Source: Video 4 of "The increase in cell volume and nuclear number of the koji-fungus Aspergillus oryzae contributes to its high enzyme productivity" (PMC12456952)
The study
The authors examine how cell volume and the number of nuclei per cell are controlled in the multinucleate filamentous fungus A. oryzae, comparing strains and species, and ask how these relate to enzyme secretion.

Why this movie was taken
It is a wide-area time-lapse of a growing mycelium of A. oryzae strain RIB40 expressing H2B-GFP, which labels nuclei, in a microfluidic device made for viewing hyphae in two dimensions, at 30 °C. Colour is partly added by image processing: nuclei were binarised and, by size and circularity, those assigned to hyphae without increased nuclei are shown white; hyphae with increased nuclei are shown green. White and green are therefore classes, not two fluorophores. Single panel, widefield epifluorescence. The printed clock gives hours, from 8 to 44 hours in the usable frames; the frame interval is not stated. Scale bar 200 µm.

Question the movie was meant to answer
As the mycelium grows, where and when are hyphae of each class seen, and how does each class extend?

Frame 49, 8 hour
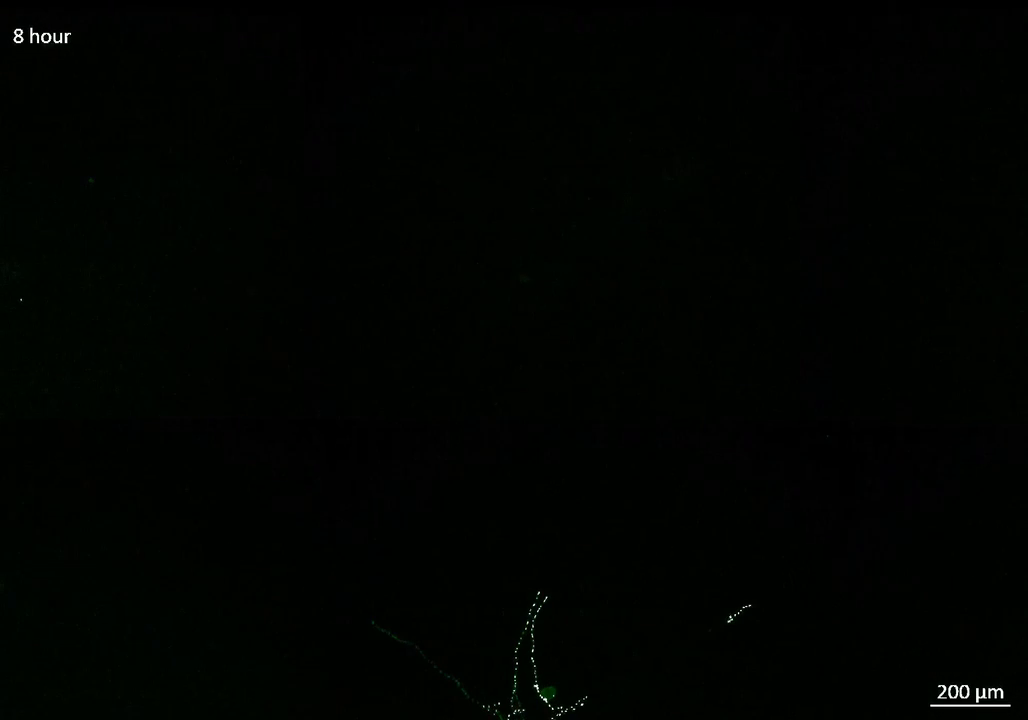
Aspergillus oryzae grows as a mycelium of tubular hyphae that elongate only at their tips, where secretory vesicles deliver membrane and wall-building enzymes, and that branch behind the tip to colonise new ground. Porous septa divide each hypha into compartments holding several nuclei that share one cytoplasm, so nuclear division has to keep pace with growth of cell volume. H2B-GFP sits in chromatin, so each dot is a nucleus, while the cell wall and cytoplasm are largely unseen. The experiment asks whether some hyphae come to hold many more nuclei than others, where and when in the colony they arise, and how they extend compared with ordinary hyphae.

At 8 hours the colony is young. Hyphae fan out from neighbouring starting points at the lower edge: the left leader and one central leader come from below the field, while the other central leader grows out beside a rounded glowing body, probably a spore or clump. About 400 µm of the left leader and 330 µm of the central one are visible, with empty territory ahead. Their nuclei form thin, nearly single-file rows in the class without increased nuclei; the faint haze along the left leader is not evidence of the other class. A short separate row to the right began as a compact group of nuclei some hours earlier, so it is very probably another germling.

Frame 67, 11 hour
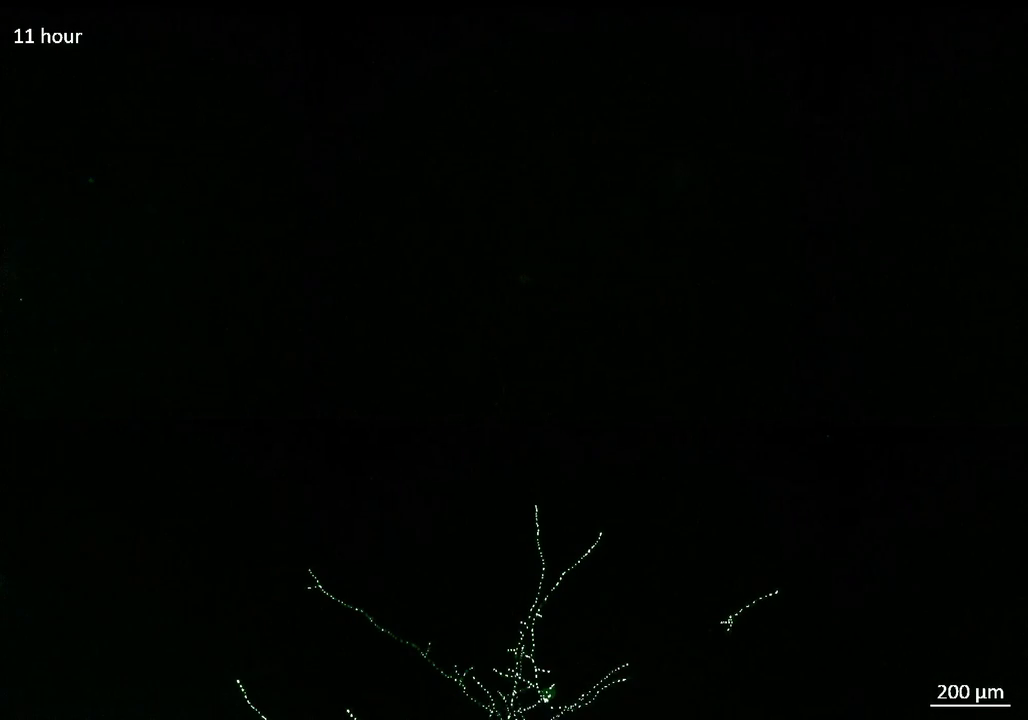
The mycelium has moved from a few unbranched leading hyphae to a branching network, growing both at its tips and behind them. The three leading hyphae each advance about 200–225 µm, roughly 70 µm per hour, and the two neighbouring ones spread apart into free ground. Nuclei still run in single file almost to each tip, so their supply is keeping pace with the lengthening cytoplasm, presumably through mitosis and forward transport along microtubules, though no division can be resolved here.

Short nucleus-filled laterals are already multiplying near the origin at 9 hours, and by 11 hours the leftmost hypha has forked close to its tip. New branches probably form where vesicle supply sets up fresh growth sites. The isolated row lengthens by only about 75 µm and branches at its other end, so it is living and growing, more slowly. More hyphae enter from below the field. All hyphae remain in the class without increased nuclei, so this early expansion involves no visible switch.

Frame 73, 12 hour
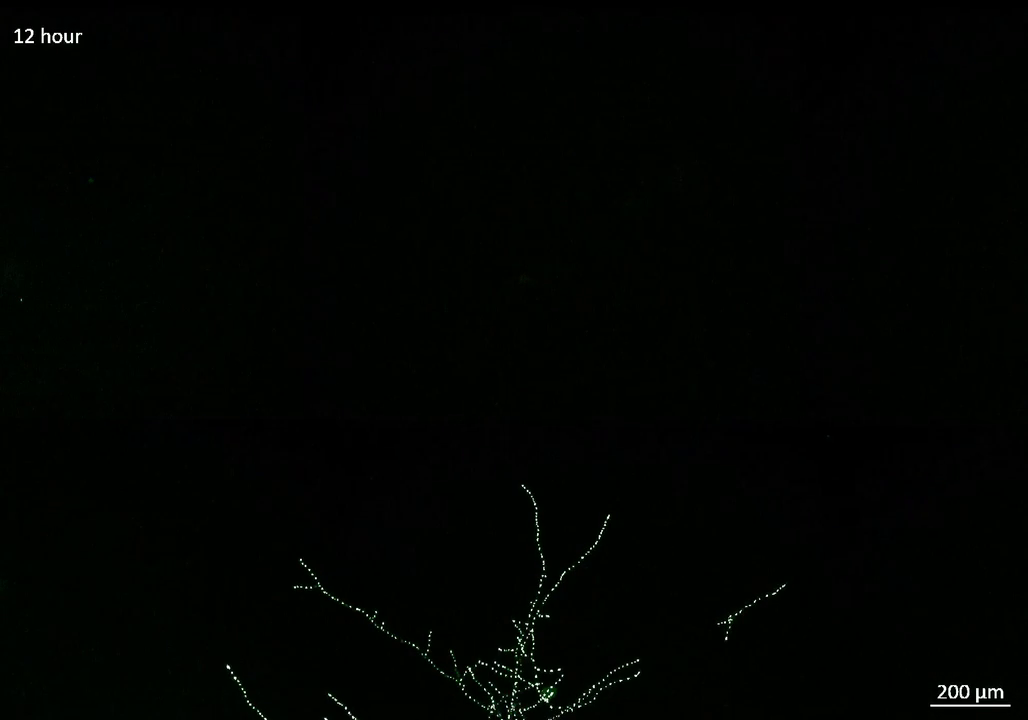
The mycelium keeps growing forward and filling in behind, with apical growth now shared among more tips. The two central leaders advance roughly 50–60 µm in this hour, close to their earlier rate, and bend further apart. In the forked left hypha, each arm gains only about 30–35 µm while the fork itself stays put, as expected if new wall is added at the tips. Their summed extension roughly matches one unforked leader, so the arms are probably dividing a common supply of vesicles and cytoplasm, though one fork cannot establish this.

Farther back on that hypha, an existing lateral lengthens and at least two new ones emerge, each already carrying one or a few nuclei. Nuclei therefore enter branches early. The isolated row grows slowly and its forked end now has two clear arms. Single-file spacing persists and no hypha clearly joins the increased-nuclei class; the dim, tinted nuclei on the left hypha at 11 hours become crisp dots here, so they were not an early switch.

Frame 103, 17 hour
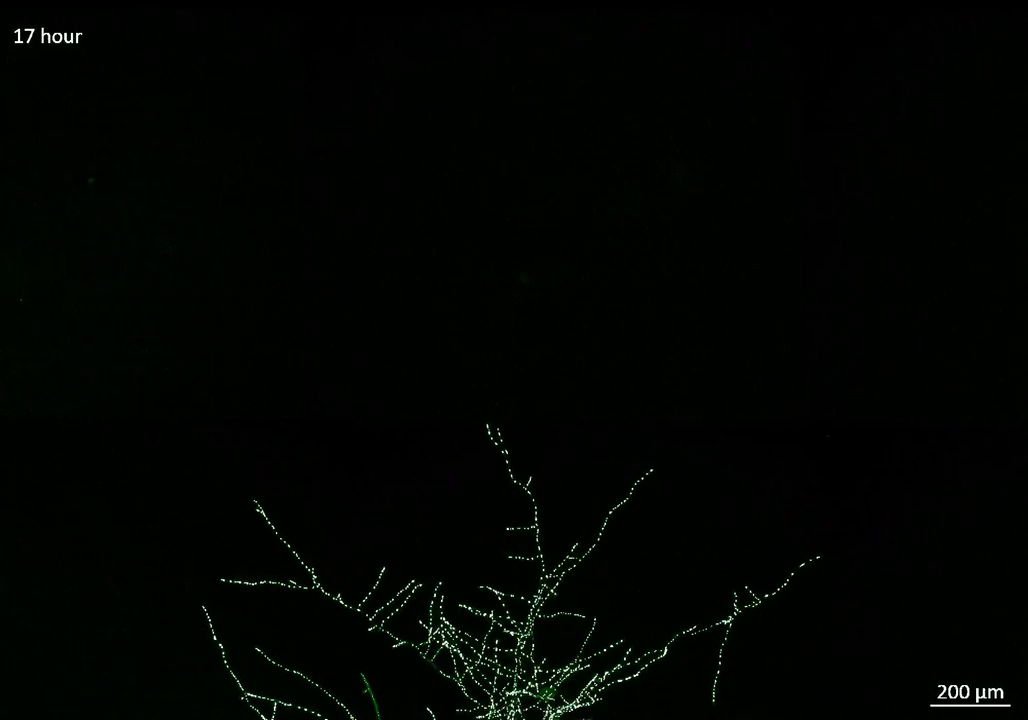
The mycelium is shifting effort from outward advance to branching, and its first clear increased-nuclei hypha has appeared. The two central leaders slow to about 35 µm per hour, while laterals lengthen and multiply behind them, probably drawing vesicles and cytoplasm from the same network, though local nutrient depletion could contribute. One leader also forks near its tip from about 14–15 hours. The left hypha's arms each now match the unforked leader, which weakens my earlier idea that the fork halves their supply. A row from the main colony approaches the isolated row and by 17 hours the two overlap side by side, roughly 15 µm apart, with no visible end-to-end fusion.

The increased-nuclei hypha enters from below, among ordinary hyphae. It edges into view by 15–16 hours, when it is still drawn in the ordinary class. By 17 hours its tip has advanced about another 55 µm, roughly one and a half times the leaders' hourly gain, most of it reads as increased-nuclei and a first side bud shows. The whole field is rendered somewhat dimmer at 17 hours than at 16, so the hour of the switch is uncertain, and its origin lies outside the field. Neighbouring hyphae under the same rendering keep their ordinary class, so any switch is local rather than colony-wide.

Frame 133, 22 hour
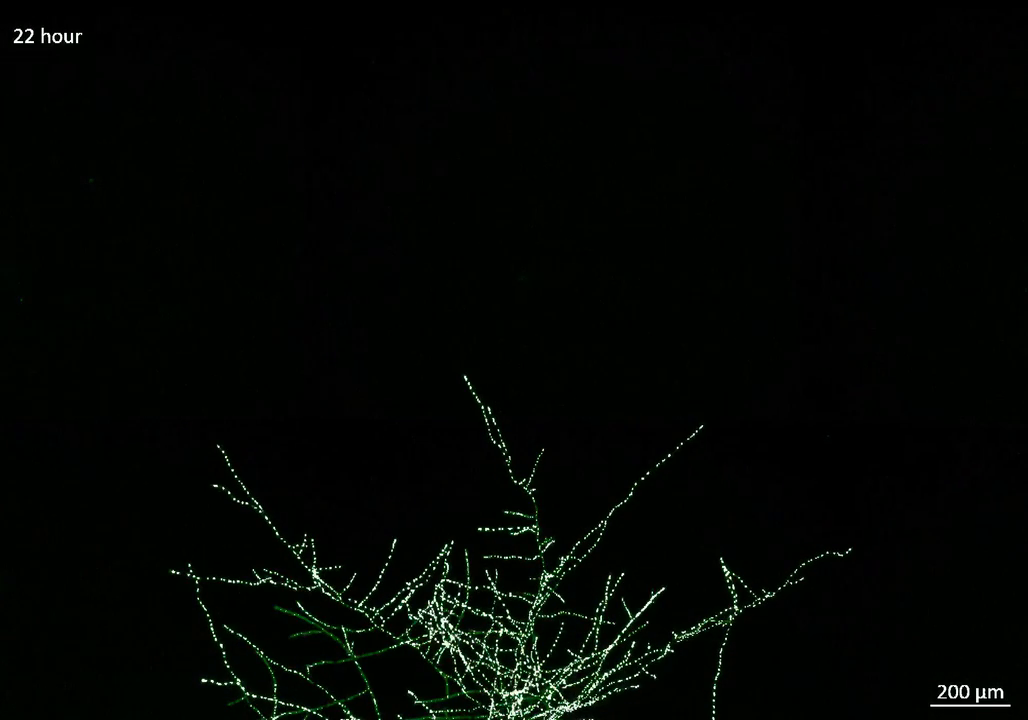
The increased-nuclei class is spreading, both by branching and by appearing at separate places, while the ordinary hyphae keep slowing. The increased-nuclei hypha seen at 17 hours carries a side arm of the same class by 18, and its main tip gains about 275 µm in five hours, about 55 µm per hour, against 25–35 for most leaders and about 17 for the far-right one. By 20 hours an ordinary lateral that budded from the left leading hypha has reached this hypha and itself reads mainly as increased-nuclei. Other members of the class show in the meshwork near the origin and farther to the lower left by 20–21 hours. Arms may therefore inherit nuclei from a crowded parent, but ordinary hyphae also seem able to give rise to the class. The label is not fixed: at 22 hours the older part of the first hypha, nearly continuous at 21, resolves into separate ordinary-class nuclei.

Ordinary hyphae mainly fill in, adding short laterals behind the leaders, and the increased-nuclei hyphae are still behind the colony edge. One very bright, almost continuous row right of the origin is drawn as ordinary, yet it extends about 55–60 µm per hour and is already branching. It is probably densely nucleate, although overlap or brightness could explain its look.

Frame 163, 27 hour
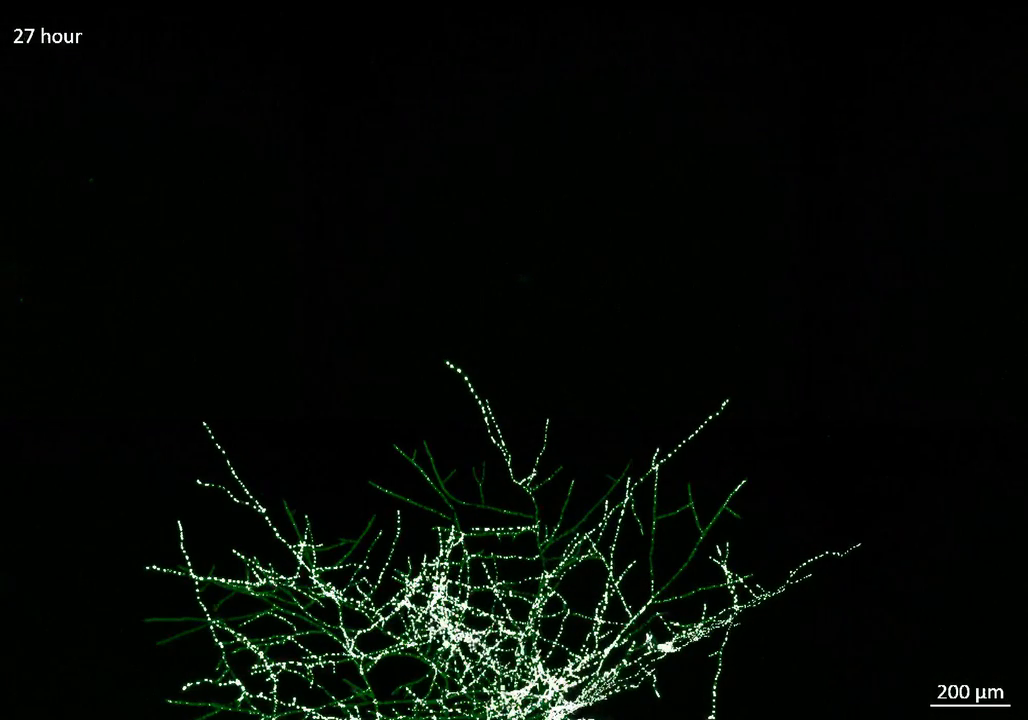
Increased-nuclei hyphae have taken over most of the colony's expansion, now in the centre and on the right as well as the left. Just behind the central leader, a short lateral classed as ordinary through 22 hours is in the increased-nuclei class by 23 and then advances about 40–65 µm per hour. Other laterals from the same stretch follow within an hour or two, while a longer one lying between two of them stays ordinary and barely lengthens, so control is local. In a close-up movie of this strain, a thick branch full of nuclei emerges from a thin hypha, and in earlier work nuclear number rose with hyphal width (PMC7275602); something similar is probable here. One hour's change of class can mislead, though: a nearby hypha reads as increased-nuclei at 20–21 hours, ordinary at 22 and increased again at 23. The very bright right-hand row puts out a side arm that joins the class by 24–25 hours and extends about 70 µm per hour.

The ordinary leaders are coming to a halt. The central one gains about 40 µm by 24 hours but only about 15 in the next three; the right one almost stops by 26–27. Because both classes share the same area, general nutrient exhaustion alone cannot explain this. Increased-nuclei tips now reach the colony's left margin but still trail the central leader.

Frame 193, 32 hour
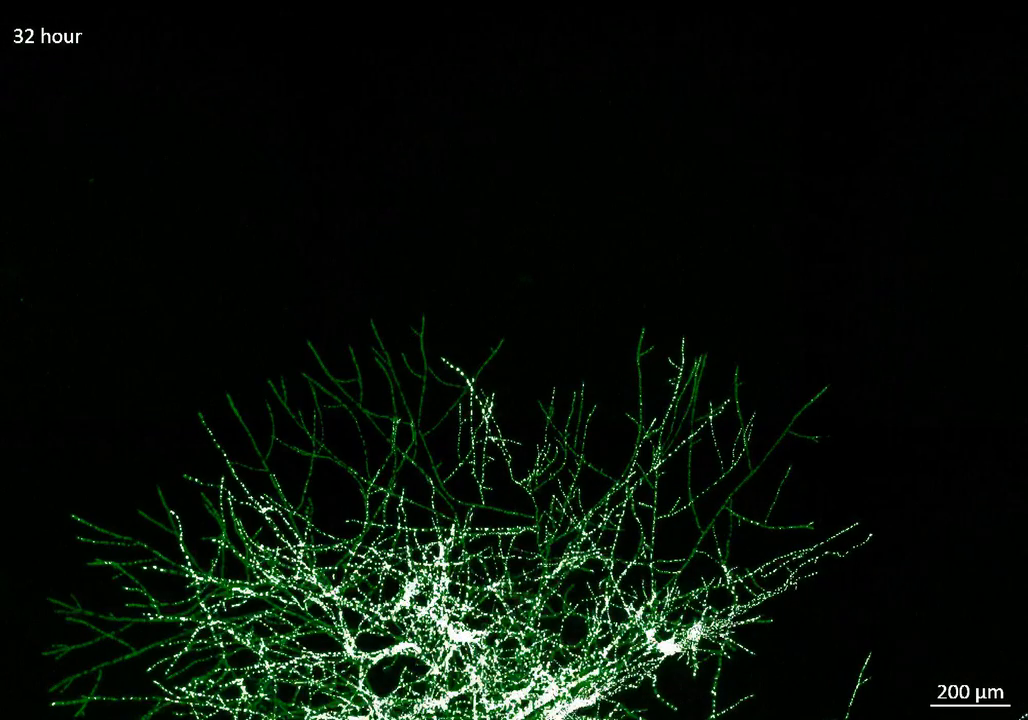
The increased-nuclei hyphae now form most of the colony's advancing edge, while the old leading tips have stopped. The central leader and the adjacent right and left leaders hardly move in five hours, and the far-right tip gains only about 35 µm. Beside the central leader, an increased-nuclei tip advances about 320 µm, a steady 60–70 µm per hour, drawing level around 30 hours and passing it by 31. Similar hyphae push out at both sides, branching as they go.

Open ground ahead of the stalled leader makes simple nutrient shortage an unlikely cause. Its tip may have lost vesicle or cytoplasm supply to other growth sites, but in A. niger the apical compartment can sustain its own growth when cut off from those behind (PMC5519613), so a change within the tip compartment is also possible. Fine hyphae growing up from a branch of an increased-nuclei lateral reach the stalled leader by 29–31 hours and mingle with it. Their nuclei change from a nearly continuous band at 28 hours to single-file ordinary dots by 31–32; the leader may add laterals of its own, but overlap hides the junctions.

Class is not a perfect predictor of speed. One right-hand hypha with mostly ordinary-class nuclei near its tip advances about 60 µm per hour, though it is an arm that read as increased-nuclei some hours earlier.

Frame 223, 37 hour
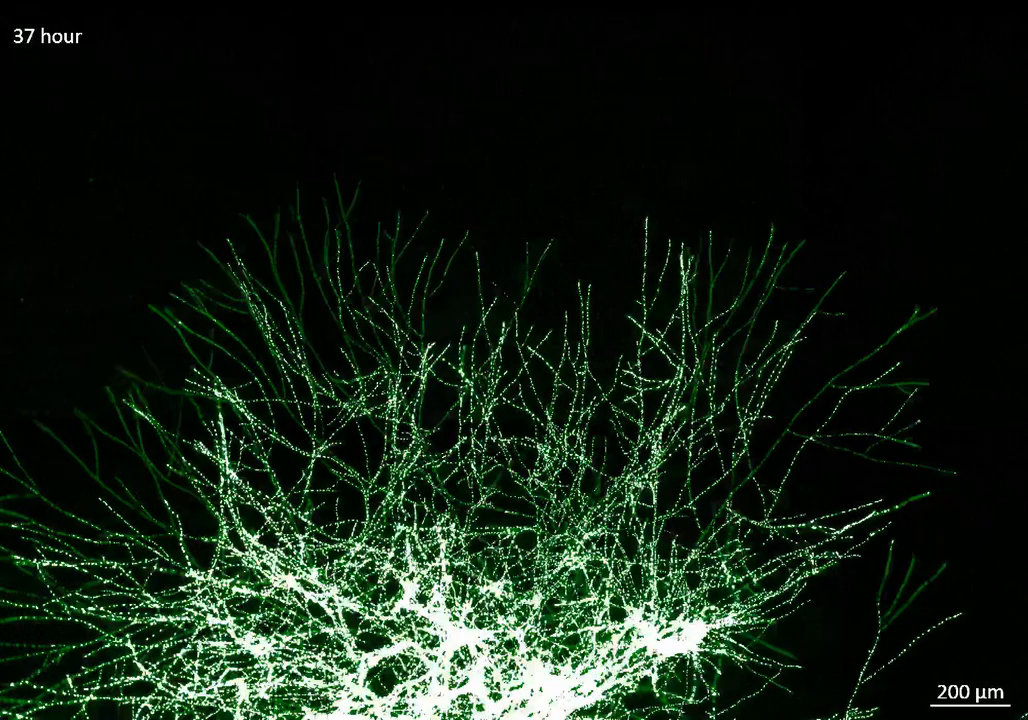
The mycelium is now advancing as a broad arc, led on both flanks by increased-nuclei hyphae, while thinner growth fills in behind them. A leading upper-left tip gains roughly 375 µm in five hours, about 75 µm per hour, with a neighbour near 100 after 35 hours; the leading right-hand hypha gains about 330 µm, 65–70 per hour. Continued apical branching spreads these tips apart, and the lower-left ones run out of the field. The old central leader's tip remains parked as neighbours pass it, so its stall is lasting.

Class now predicts speed less well: hyphae to the right of that leader, showing mostly separate ordinary-class nuclei, still gain about 250 µm. Several hyphae also change class as they age. A leading right-of-centre hypha and the branch that crossed the old leader both go from a nearly continuous increased-nuclei band at 32 hours to mostly ordinary dots by 35–37, while still advancing about 55 µm per hour. The change includes stretches laid down before it, so dilution of nuclei into new tip cytoplasm cannot be the whole cause. Nuclei may space out along these stretches, or brighter labelling and the classification threshold may separate dots that were there before. Much of the fill-in network is ordinary-class, so fast hyphae may open territory that finer branches then occupy.

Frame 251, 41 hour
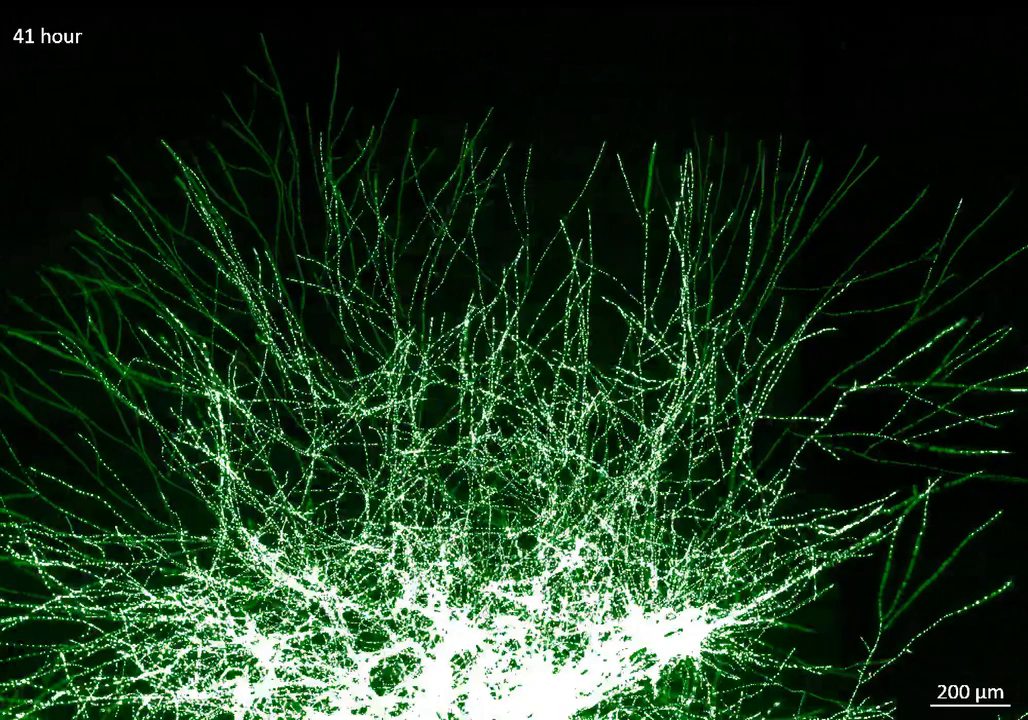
The mycelium keeps widening through apical growth, and its increased-nuclei front holds a fast pace. The upper-left leaders, still in that class, gain roughly 300–390 µm in four hours, about 75–95 µm per hour, and put out arms behind their tips. These rates are close to what the same hyphae reached by 35–37 hours, so the front is keeping its speed rather than gaining more.

In the centre, a hypha with mostly separate, ordinary-class nuclei advances about 280 µm (70 per hour), while its neighbours manage about 45–60. It is the continuation of the increased-nuclei branch that crossed the old leader, so speed overlaps between classes as drawn, but not clearly between lineages. The leading right-of-centre hypha that had become dotted by 37 hours grows a new, nearly continuous increased-nuclei tip by 39–40. The labelled band there is about 10 µm wide against 5 µm in the dotted stretch behind it, and neighbours stay dotted, so a local widening with more nuclei is more likely than a threshold effect. Its rate stays near 45–50 µm per hour, so more nuclei do not bring immediate acceleration.

Behind the front, finer branches keep filling gaps with mostly ordinary-class nuclei, but near the origin saturation hides individual nuclei and any class change.

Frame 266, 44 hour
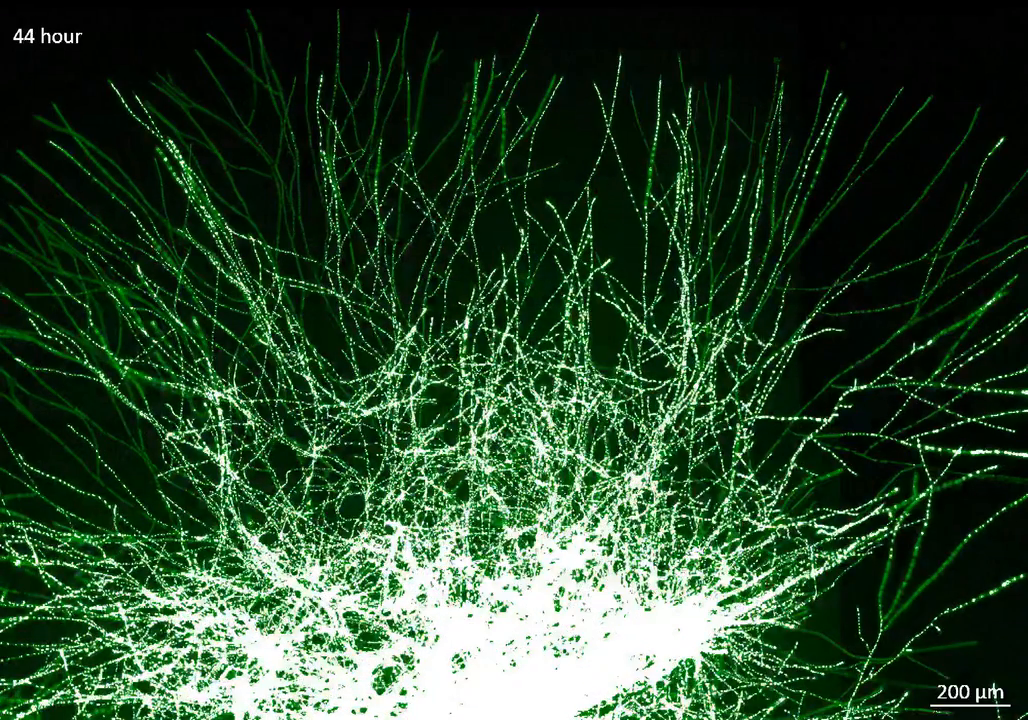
The colony keeps expanding through apical growth along a nearly continuous arc, while the interior packs with branches. Upper-left leaders still in view gain about 165–240 µm in three hours, roughly 55–80 µm per hour, and right-flank tips keep a similar pace. That is a little below the 75–95 of the preceding hours, but several of the fastest tips have reached the field edge and can no longer be measured.

In the centre, tips with mostly separate, ordinary-class nuclei gain about 75–80 µm per hour, while the thickened increased-nuclei tip beside them manages about 50, so class as drawn no longer separates fast from slow. At least one of these fast ordinary tips is the continuation of a hypha that was in the increased-nuclei class at 32 hours, so it does not show that an always-ordinary hypha can grow this fast.

Second-rank central tips advance only about 20 µm per hour or less behind that front, perhaps because growth supply goes to other apices. The saturated zone near the origin spreads outward, fitting continued branching and nuclear division, but overlap hides both. Across the movie, increased-nuclei hyphae appear locally, open territory early and persist at the margin, without establishing that extra nuclei cause fast growth.

